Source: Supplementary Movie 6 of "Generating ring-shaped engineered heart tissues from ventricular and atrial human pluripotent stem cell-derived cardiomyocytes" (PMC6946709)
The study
The authors differentiate human embryonic stem cells (HES3-NKX2-5 eGFP reporter line) into atrial or ventricular cardiomyocytes, embed them in collagen to make ring-shaped engineered heart tissues (EHTs), and compare their electrical activity, contraction and drug responses.

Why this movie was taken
It belongs to the drug tests on atrial EHTs that were in arrhythmia. The drugs are flecainide (10 µM) and vernakalant (30 µM), with recordings made about 10 min after drug addition. Rings are loaded with the voltage-sensitive dye Di-4-ANBDQBS and filmed with a fast EM-CCD camera on a fluorescence macroscope; blebbistatin is used to suppress motion. Colour shows the processed voltage-dye signal, not anatomy; the colour scale is not given. The movie opens with a text card, and at least some recordings show one ring with a text label at the left. The order of all clips, frame interval, playback speed and scale are not stated.

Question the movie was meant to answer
How does electrical activity travel in arrhythmic atrial rings, and does it differ between recordings without and with each drug?

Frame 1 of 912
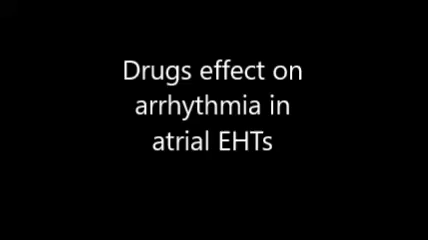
The tissue under study is a ring of human stem-cell-derived atrial cardiomyocytes embedded in collagen. In cardiac tissue generally, sodium channels fire each cell's upstroke, gap junctions pass current to the next cell, and potassium currents repolarize the membrane; until sodium channels recover, the cell is refractory. Normally a wave starting at one site would spread both ways around such a ring, and its two fronts would meet and extinguish each other. If one direction is blocked, a single front can keep circling, provided the tissue ahead recovers before it returns. Short atrial action potentials favour this re-entry, so it is a likely form of arrhythmia here, though a rapidly firing focus is the alternative.

The drugs probe that balance. Flecainide mainly blocks sodium channels, slowing conduction and reducing excitability. Vernakalant blocks atrial potassium currents, including the Kv1.5 current, plus sodium current in a rate-dependent way, which prolongs refractoriness. Either could slow or end a circulating wave. Di-4-ANBDQBS reports membrane voltage, while blebbistatin inhibits myosin so that contraction does not distort the signal.

This frame holds only the title, naming drug effects on arrhythmia in atrial EHTs; no tissue is visible, so the rings' rhythm, wave direction and drug response are still unknown.

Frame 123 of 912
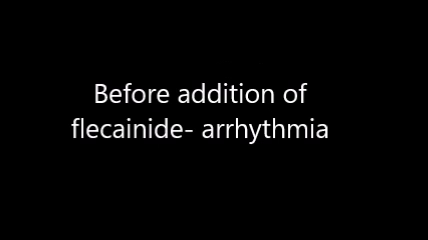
The next ring will be an atrial tissue before flecainide, which the authors' card already classes as arrhythmic, so its sodium channels are still free of the drug and its own excitability sustains the rhythm. No tissue has appeared yet, so the card gives the authors' diagnosis and not a mechanism.

This recording is the baseline for judging flecainide. If the ring holds a re-entrant wave, one front should keep travelling the same way around and re-excite each segment after it recovers, with no quiet pause across the whole ring. If a fast focus drives it, two fronts should leave one site repeatedly and collide on the far side. Which pattern appears matters for the drug: in re-entry, flecainide would have to make the circulating front fail, whereas with a focus it would have to suppress the firing site or block exit from it.

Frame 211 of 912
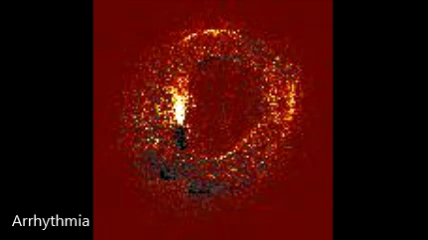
The atrial ring, still free of flecainide, appears for the first time, and its cardiomyocytes are probably not all at the same voltage. Di-4-ANBDQBS signal is strongest in one short stretch along the inner wall and moderate on the opposite side of the ring, while the arc next to the strong stretch is low. If high signal means depolarization, which the missing scale leaves open, some cells are firing while neighbours are resting or recovering. Re-entry requires such a split, but a focal wave caught mid-spread would also give it, and one frame shows no direction of travel.

Part of the pattern may instead be movement: one arc is high on its outer rim and low on its inner rim, the opposite arc is reversed, and the strongest patch abuts a very low one, as if the whole ring had shifted slightly, perhaps through contraction that blebbistatin did not fully suppress. The mechanism of this arrhythmia therefore remains undecided.

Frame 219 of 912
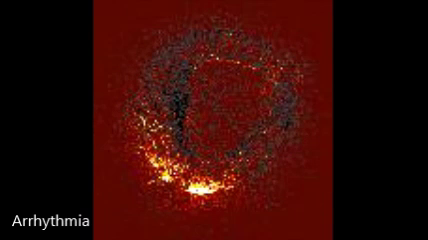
A depolarization wave is probably crossing this drug-free ring in one direction, counterclockwise as viewed. High voltage-dye signal extends down the inner wall, appears in the adjoining lower arc, then reaches the bottom, about a quarter of the way around. Sodium current in each activated segment presumably passes through gap junctions and brings the next to threshold. Behind the front, the inner wall falls to low signal, as expected if its potassium currents have repolarized it. The low patches seen ahead of the front lit up in turn, so they were probably resting tissue, and my earlier suggestion that the strongest patch was movement now looks unlikely; the thin rim signals may still be motion.

No matching front is evident coming the other way, which favours re-entry over a focus. A complete lap re-exciting the inner wall has not yet been seen, so a focus with a poorly visible second front remains possible.

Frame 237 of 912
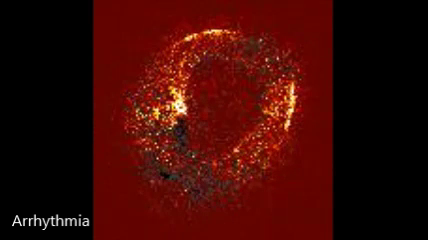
The drug-free ring re-excites itself with a repeating sequence: high voltage-dye signal returns to the inner wall, descends it, crosses the adjoining lower arc and reaches the bottom 13 to 14 movie frames after its last visit. By this frame the inner wall is lighting again. The wall-to-bottom stretch takes over half the cycle and the rest of the ring far less, so conduction is probably slow there, perhaps through poor coupling or incompletely recovered sodium channels. Such delay gives tissue ahead time to recover, which favours re-entry.

The circuit may not be the whole ring. Signal also climbs the outer side of the same wall before the inner side fires, suggesting a small loop within that thick segment. The arc opposite and the top are now active together with low tissue between them, as if two fronts were converging. My earlier inference from a missing opposing front was therefore premature: whole-ring re-entry, a local loop and a rapid focus nearby all remain possible, and rim motion may contribute.

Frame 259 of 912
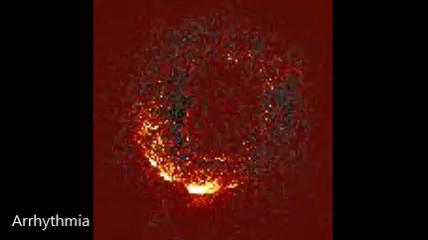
The drug-free ring completes two more laps at an almost unchanged pace: twice its inner wall fires from top to bottom, then the lower outer arc and bottom, which light about 13 movie frames apart. Such regularity implies a stable driver, with each segment recovering just in time for the next wave.

A small re-entrant loop within the thick wall now seems the likelier driver. After the bottom fires, signal appears both in the opposite arc and up the wall's outer side to the top; the top signal then shifts toward the arc opposite and fades. Two fronts probably leave the loop and extinguish each other there, while the wave turns back down the inner wall. My inference of slow wall-to-bottom conduction weakens, because the remaining tissue may be activated from both sides rather than by one fast front.

A nearby focus remains possible, and residual contraction could contribute to the alternating inner- and outer-edge signals.

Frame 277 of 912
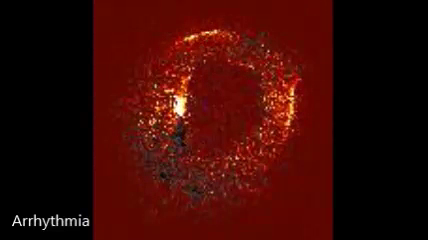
The drug-free ring completes another lap, its bottom lighting again 13 to 14 movie frames after the last peak, and the order of firing further supports a small re-entrant loop within the thick wall. Signal climbs the wall's outer side, turns down its inner side, emerges at the inner side's lower end, then reaches the lower outer arc. From there it spreads both along the bottom and back up the outer wall. At one point almost only the lower turn is active, so the rhythm may survive each cycle through that small patch while the rest recovers.

Conduction probably slows at this turn: the wave needs about six frames for a short stretch, then activates most of the ring in another six. This partly restores the slow conduction I had discounted. Now the upper inner wall and the opposite arc are active together, so a front travelling the whole ring is unlikely to be re-exciting the wall. A nearby focus is less likely but not excluded.

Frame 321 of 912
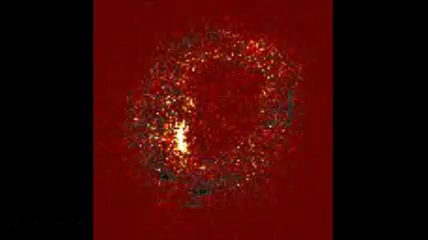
The drug-free ring sustains its arrhythmia for three more laps without a pause. The inner wall and the bottom with the lower outer arc keep taking turns, each re-exciting every 13 to 14 movie frames. Each segment therefore recovers enough to fire again every cycle, and the driver neither drifts nor stops by itself. This is the baseline flecainide has to disturb.

While the bottom fires, the inner wall is low and the outer side of the same wall is active. That still fits a local loop in the thick wall, but a focus nearby could produce the same alternation.

A second front leaves the wall in each lap: signal runs along the outer side of the top to the shoulder beyond it within about four frames, while the bottom front has already lit the opposite arc. The two probably converge between that shoulder and the arc. Because the outer-rim signal travels, contraction alone is an unlikely cause; the hair-thin signal that flashes along the inner rim of the top may still be residual movement. The last activation of the inner wall is as strong as those before it, so the rhythm shows no sign of failing.

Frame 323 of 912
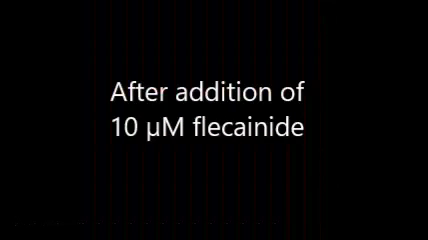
The drug-free recording ends with the lower inner wall of the ring firing again, so the arrhythmia had not stopped by itself. The next recording is of tissue exposed to 10 µM flecainide, presumably the same ring about ten minutes later. No tissue is visible yet, so the response is unknown.

In cardiac cells generally, flecainide enters sodium channels mainly when they open and leaves slowly, so block builds up with rapid firing. A ring re-exciting every 13 to 14 movie frames should therefore be strongly affected, provided sodium current carries its upstroke. That is not certain: isolated atrial cells from this study had slow upstrokes that others read as calcium-dependent [PMC7979815], although the authors expect some maturation in the rings [PMC7979785]. With less upstroke current, each segment would pass less current to the next, so a surviving loop should take longer per lap. If block is deep enough, the front would probably fail first at the slow lower turn of the thick wall. A focus might instead fire more slowly or lose its exit. Comparing lap times assumes both clips play at the same speed, which is not stated.

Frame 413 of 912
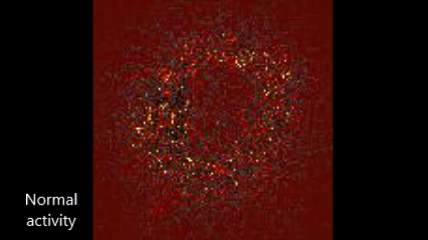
With flecainide present, the atrial ring appears to be electrically quiet at this instant: voltage-dye signal is scattered as pixel-scale noise all around the ring, with no coherent active segment beside a recovering one. Before the drug, some part of the ring was firing throughout each lap, so a pause shared by the whole ring is what I would expect if the self-sustaining wave had stopped. The authors label this recording "Normal activity", which supports that reading, but one frame cannot exclude weak activity hidden in the noise, and no beat has been seen yet.

Termination itself was not filmed. Probably sodium-channel block left the front with too little current to excite the tissue ahead, perhaps at the slow lower turn. At 10 µM, flecainide is also known to block hERG potassium channels, which could lengthen refractoriness and help close the loop. Suppression of a rapid focus remains possible. The next beat should show whether activation starts at one site and is followed by rest.

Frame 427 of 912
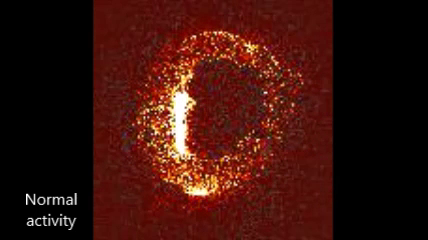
With flecainide present, the atrial ring now fires a beat that starts from one place after electrical quiet. Voltage-dye signal first gathers in a small patch on the outer side of the thick wall, with little organised activity elsewhere. It spreads up and down that outer wall, then reaches the top and the bottom, so the wave leaves in both directions, as expected from a pacemaker-like focus rather than a surviving loop. The two fronts should meet in the opposite arc, but that arc is still weak and no collision is visible.

The inner wall fires late, from its lower end upward, whereas before the drug it fired downward. Current probably crosses this wall poorly and has to go around its lower turn. Such a barrier could have anchored the local loop. The origin in the same wall, however, also keeps a drug-slowed focus possible. The bright edges may include residual contraction, and the rest after this beat has yet to be seen.

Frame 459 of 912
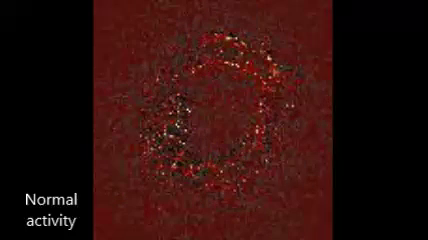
With flecainide present, the atrial ring finishes one beat on the side opposite its origin and then rests, which is what a stopped re-entrant loop or a suppressed rapid focus would leave behind. While the inner wall still fires, one front reaches the shoulder beyond the top and fades there. The other travels from the bottom through the lower part of the opposite arc and lights that arc's outer rim about ten movie frames later. This continuous path makes the crescent there the last tissue of the same beat, not a separate discharge, although movement may sharpen its edge.

The drug-free ring covered the same bottom-to-arc stretch in about three frames. If playback speeds match, conduction is now roughly three times slower, as sodium-channel block would predict. The front from the shoulder becomes too faint to follow, so a collision is likely but not resolved.

No organised signal follows for nearly 20 frames, longer than a drug-free lap, so no circulating front re-excites the wall. Then the dye signal drops all around the ring within two frames, back to the level at the start of the clip. Cells repolarizing one after another would not do that, so the recording has probably restarted.

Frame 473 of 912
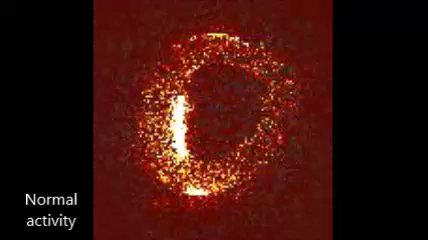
With flecainide present, the atrial ring again fires from the same place after rest, as a slow pacemaker-like focus would. Voltage-dye signal rises first along the outer side of the thick wall, reaches the lower outer arc in about four movie frames and the top in about six, then the bottom. Each site lights 46 to 47 frames after its last activation, about three and a half drug-free laps if playback speeds match. However, the whole ring had just jumped back to its starting level and the delay is almost the same at every site, so this is probably a replay of the same beat and not a measured beat interval.

The inner wall lights after the outer wall, from a patch partway along it that extends mainly upward and slightly downward. This weakens my claim that current must go around the lower turn; it may cross the wall slowly. The sharp-edged inner band could be exaggerated by residual contraction following the electrical wave. The opposite arc stays weak, so no collision is shown.

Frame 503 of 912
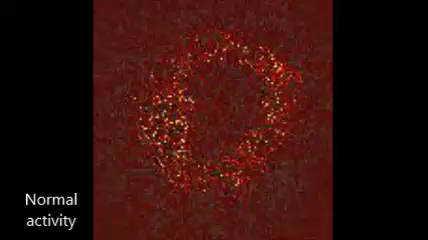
With flecainide present, the atrial ring completes this beat on the side opposite its origin and then rests, as expected when a wave from one site runs out of excitable tissue. While the inner wall is still firing, voltage-dye signal reaches the shoulder between the top and the opposite arc, and the bottom is also active. The lower front then moves through the lower part of the opposite arc, and about six movie frames later the arc lights, strongest in an outer-rim crescent, as the inner wall fades.

This repeats the slow bottom-to-arc path, taking about ten frames. The two fronts probably extinguish each other between that arc and the shoulder, each meeting refractory tissue behind the other, but the upper front fades before any collision is resolved and rim motion may sharpen the crescent.

Only scattered noise follows for about 16 movie frames, slightly longer than a drug-free lap if playback speeds match, so no circulating front re-excites the wall. The beat is probably a replay, so it adds little independent evidence and gives no rate.

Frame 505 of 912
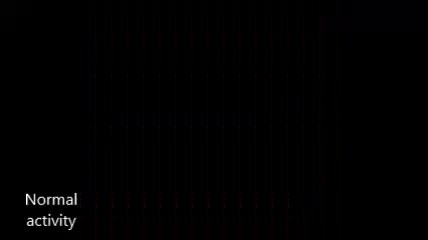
The flecainide-treated atrial ring was last seen at rest, with only scattered voltage-dye noise, and it is no longer visible. The picture goes black within one step while the label stays, so the recording has been cut and the cells have not lost their membrane voltage.

The timing of this cut supports a replay. It comes about 46 movie frames after the ring's sudden return to its starting level, which is also the spacing between the two similar beats. A single recorded beat was therefore probably played twice, and that spacing should not be taken as a pacemaker rate.

The weaker conclusion still stands: no second organised wave appears before the clip ends, roughly 40 frames after the beat's onset, or about three drug-free laps if playback speeds match. That fits a loop that has stopped or a focus that has slowed, but the clip is too short to show a lasting regular rhythm.

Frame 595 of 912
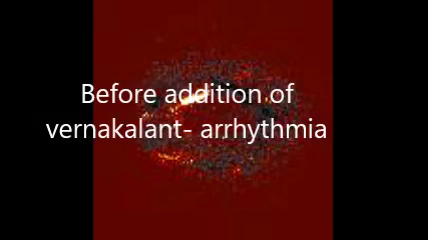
A second arrhythmic atrial recording begins, before vernakalant, and its cardiomyocytes are probably at different stages of the action potential. The tissue outline is a flatter oval than in the flecainide recordings, so this is probably another ring with its own baseline. Voltage-dye signal is intense along one short stretch of the upper inner wall and moderate in the lower outer arc on the same side, while low patches lie along the neighbouring inner edge and in the opposite arc. If high signal means depolarization, separate segments are active while others rest or recover, as could happen with re-entry or with a rapid focus whose wave is still spreading.

Movement is an alternative: a small downward shift of the ring could brighten an upper inner rim and a lower outer rim together, although the low stretch beside the bright inner edge does not fit a uniform shift. One active view gives neither direction nor lap time, so the driver in this ring is still unknown.

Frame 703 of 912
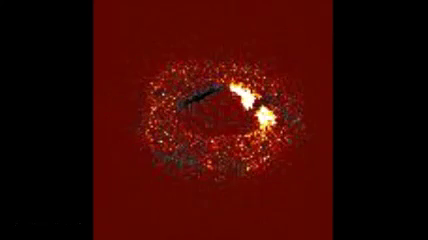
This untreated ring fires rapidly and without pause from its right shoulder. Two neighbouring patches of the inner wall there light together every 9 to 10 movie frames, a shorter cycle than the first ring's if playback speeds match. One front then crosses the upper inner wall leftward, with low, probably recovering tissue just ahead of it, and reaches the left end about four to six frames later. Another moves outward to the shoulder's outer side. The shoulder fires again soon after the left end has lit, so the driver probably sits in or beside it: a small loop through the shoulder or a rapid focus would both fit, and a single front circling the whole ring does not.

The lower half does not follow every cycle. It lights broadly only three times, about 33 frames apart or every three to four shoulder cycles; the first time, signal starts in one small bottom patch and spreads both ways. Activation from the shoulder may be blocked on most cycles, or the bottom may hold a second, slower source. The authors report multiple re-entrant circuits in most of their atrial rings [PMC7979785], which allows either.

Thin flashing rims probably include residual contraction, but the travelling inner-wall signal is too orderly for movement alone.

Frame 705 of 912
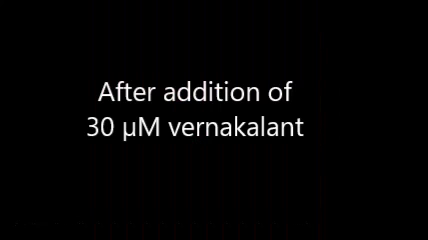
The untreated ring was still firing when its recording ended, with two strong patches of voltage-dye signal at its right shoulder while the left upper inner wall, high earlier, was low. Its arrhythmia therefore had not stopped by itself before the cut, although its driver stays unresolved. The card now announces 30 µM vernakalant; no treated tissue is visible, so the response is unknown.

If a loop drives this ring, vernakalant could stop it by a different balance from flecainide. Less Kv1.5 current should delay repolarization, so the front would run into tissue still refractory from the previous lap, and sodium-channel block, strongest at fast rates, would weaken that front further. A surviving loop would probably take longer per lap, whereas a stopped one would leave rest between beats from one site. A focus could also slow or lose its exit, so quiet alone would not identify the original mechanism.

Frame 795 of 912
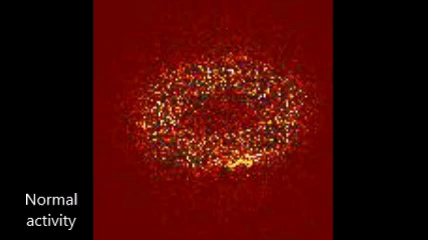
With vernakalant present, the atrial ring is probably at the end of a beat. Voltage-dye signal is raised as scattered speckle all around the ring, with almost no low tissue, and one small coherent patch stands out on the lower outer edge. In the flecainide recording the ring was low before its beat and kept raised speckle afterwards, so the same state here suggests that most cells have already fired. The patch would then be the last tissue to activate, where two fronts might have met.

It could instead be the start of a new beat, or residual movement at that edge; only its spread or fading can tell. Before the drug, strongly active and low segments sat side by side throughout, so the absence of such a split fits a stopped loop or a slowed focus, and the authors label this "Normal activity". Termination was not filmed. In their work 30 µM vernakalant lengthened atrial action potentials, and they suggest that longer refractoriness and sodium-channel block both contribute to stopping arrhythmia [PMC7979785], but this ring's original driver was never established.

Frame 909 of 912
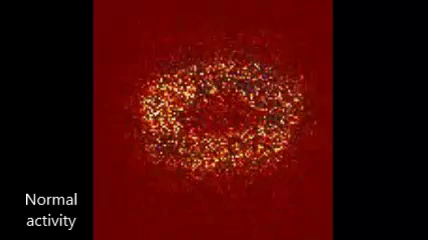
With vernakalant present, the atrial ring now fires separate beats, each from one site and each followed by near-global rest. The small lower patch fades without spreading, so it was the end of a beat. Three further beats then start on the outer side of the right shoulder, about 36 and 44 movie frames apart, roughly four times slower than before the drug if playback speeds match. In each, one front crosses the upper inner wall leftward and descends the far end, while the other runs down the shoulder's inner side to the lower edge. They meet along the bottom about 16 frames after onset in the first two beats and about 11 in the third, and signal then fades as each front runs into refractory tissue. This is two-way spread and collision, not circulation.

The bright inner-wall band travels from site to site, so it is mainly electrical, although contraction may sharpen it. After the second beat, faint signal returns briefly at the bottom and the shoulder but does not spread.

The beats begin in the same shoulder that fired rapidly before the drug. A slowed focus there would explain this, but so would a natural pacemaker revealed once a nearby loop had stopped. The third beat is still fading now.

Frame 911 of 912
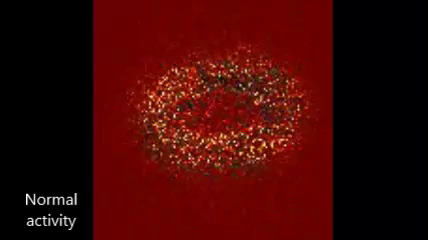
The vernakalant-treated ring is still recovering from its third beat when the movie ends. Its voltage-dye signal is scattered and a little weaker than two frames earlier, with the upper-left shoulder and the bottom falling most, which continues the decline since the fronts met. Cells are therefore probably still repolarizing and not yet fully at rest, and no group of neighbours depolarizes together.

Two frames are far shorter than one lap in either drug-free ring, so this moment alone cannot show that the arrhythmia is gone; the evidence is the three earlier beats with rest between them. The clip stops about 20 frames after the third onset, before a fourth beat would be due. Whether vernakalant closed a loop by prolonging refractoriness, weakened its front through sodium-channel block, or slowed a focus remains unresolved.

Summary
Each ring is a loop of coupled atrial cardiomyocytes. Upstroke current and gap junctions advance a wave, potassium currents repolarize cells behind it, and recovery time decides whether it can return. Times are movie frames, because the real interval is not stated, and comparisons between clips assume equal playback.

The first drug-free ring (about frames 211–321) never rested as a whole. Its inner wall and bottom fired in turn every 13–14 frames, probably driven by a small loop in the thick wall. With flecainide (frames 413–503), it fired from the outer side of that wall in both directions, activated the opposite arc last, and rested. The second beat is probably a replay.

A second, flatter ring fired from its right shoulder every 9–10 frames before vernakalant (frames 595–703), while its lower half lit broadly only about every 33. With the drug (frames 795–911), three complete beat onsets came 36 and 44 frames apart from that shoulder, each spreading both ways and ending at the bottom. Neither termination was filmed. Residual contraction may sharpen edge signals.

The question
The movie answers much of this. Before each drug, activity repeats rapidly without whole-ring rest. Frames 219–321 favour a local loop over whole-ring re-entry, and frames 597–703 point to a driver in or beside the shoulder; a rapid focus is not excluded in either. With each drug, one site starts a beat, two fronts spread, and rest follows. The fronts visibly meet with vernakalant; with flecainide their collision is unresolved. The pattern resembles the rhythm after field stimulation in Supplementary Movie 5, so it is not specific to a drug.

One possible difference is conduction: with flecainide the bottom-to-opposite-arc stretch took about ten frames instead of three. That fits sodium-channel block, but the vernakalant ring has no equivalent comparison. The authors report that arrhythmia in such rings usually lasts for weeks [PMC7979785], which makes spontaneous stopping less likely, yet untreated time controls, washout and lasting rhythm are not shown.

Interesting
1. The wave probably slows at the lower turn of the thick wall (frames 259–277), so poor coupling or fibre arrangement there could anchor a local loop. Confidence is moderate. Map conduction velocity at higher resolution, stain connexins and collagen, then cut or optically silence that turn and see whether the rhythm stops.

2. In both rings, beats with the drug start in the region that fired rapidly before it (frames 413–427 and 811–895). A pacemaker-like cluster might have driven or triggered the arrhythmia, or the overlap may be coincidental. Confidence in the origins is high, and in the link low. Map beats before arrhythmia and after washout, stain for HCN4, and pace from elsewhere.

3. In the second ring the lower half follows only about one in three or four shoulder cycles (frames 617–691). It could be conduction block around the shoulder or a second, slower source; the first episode spreads both ways from one bottom patch. Confidence in the slower lower rhythm is fairly high, in its cause low. Record longer, and silence the shoulder: a second source should continue, whereas blocked tissue should fall quiet.

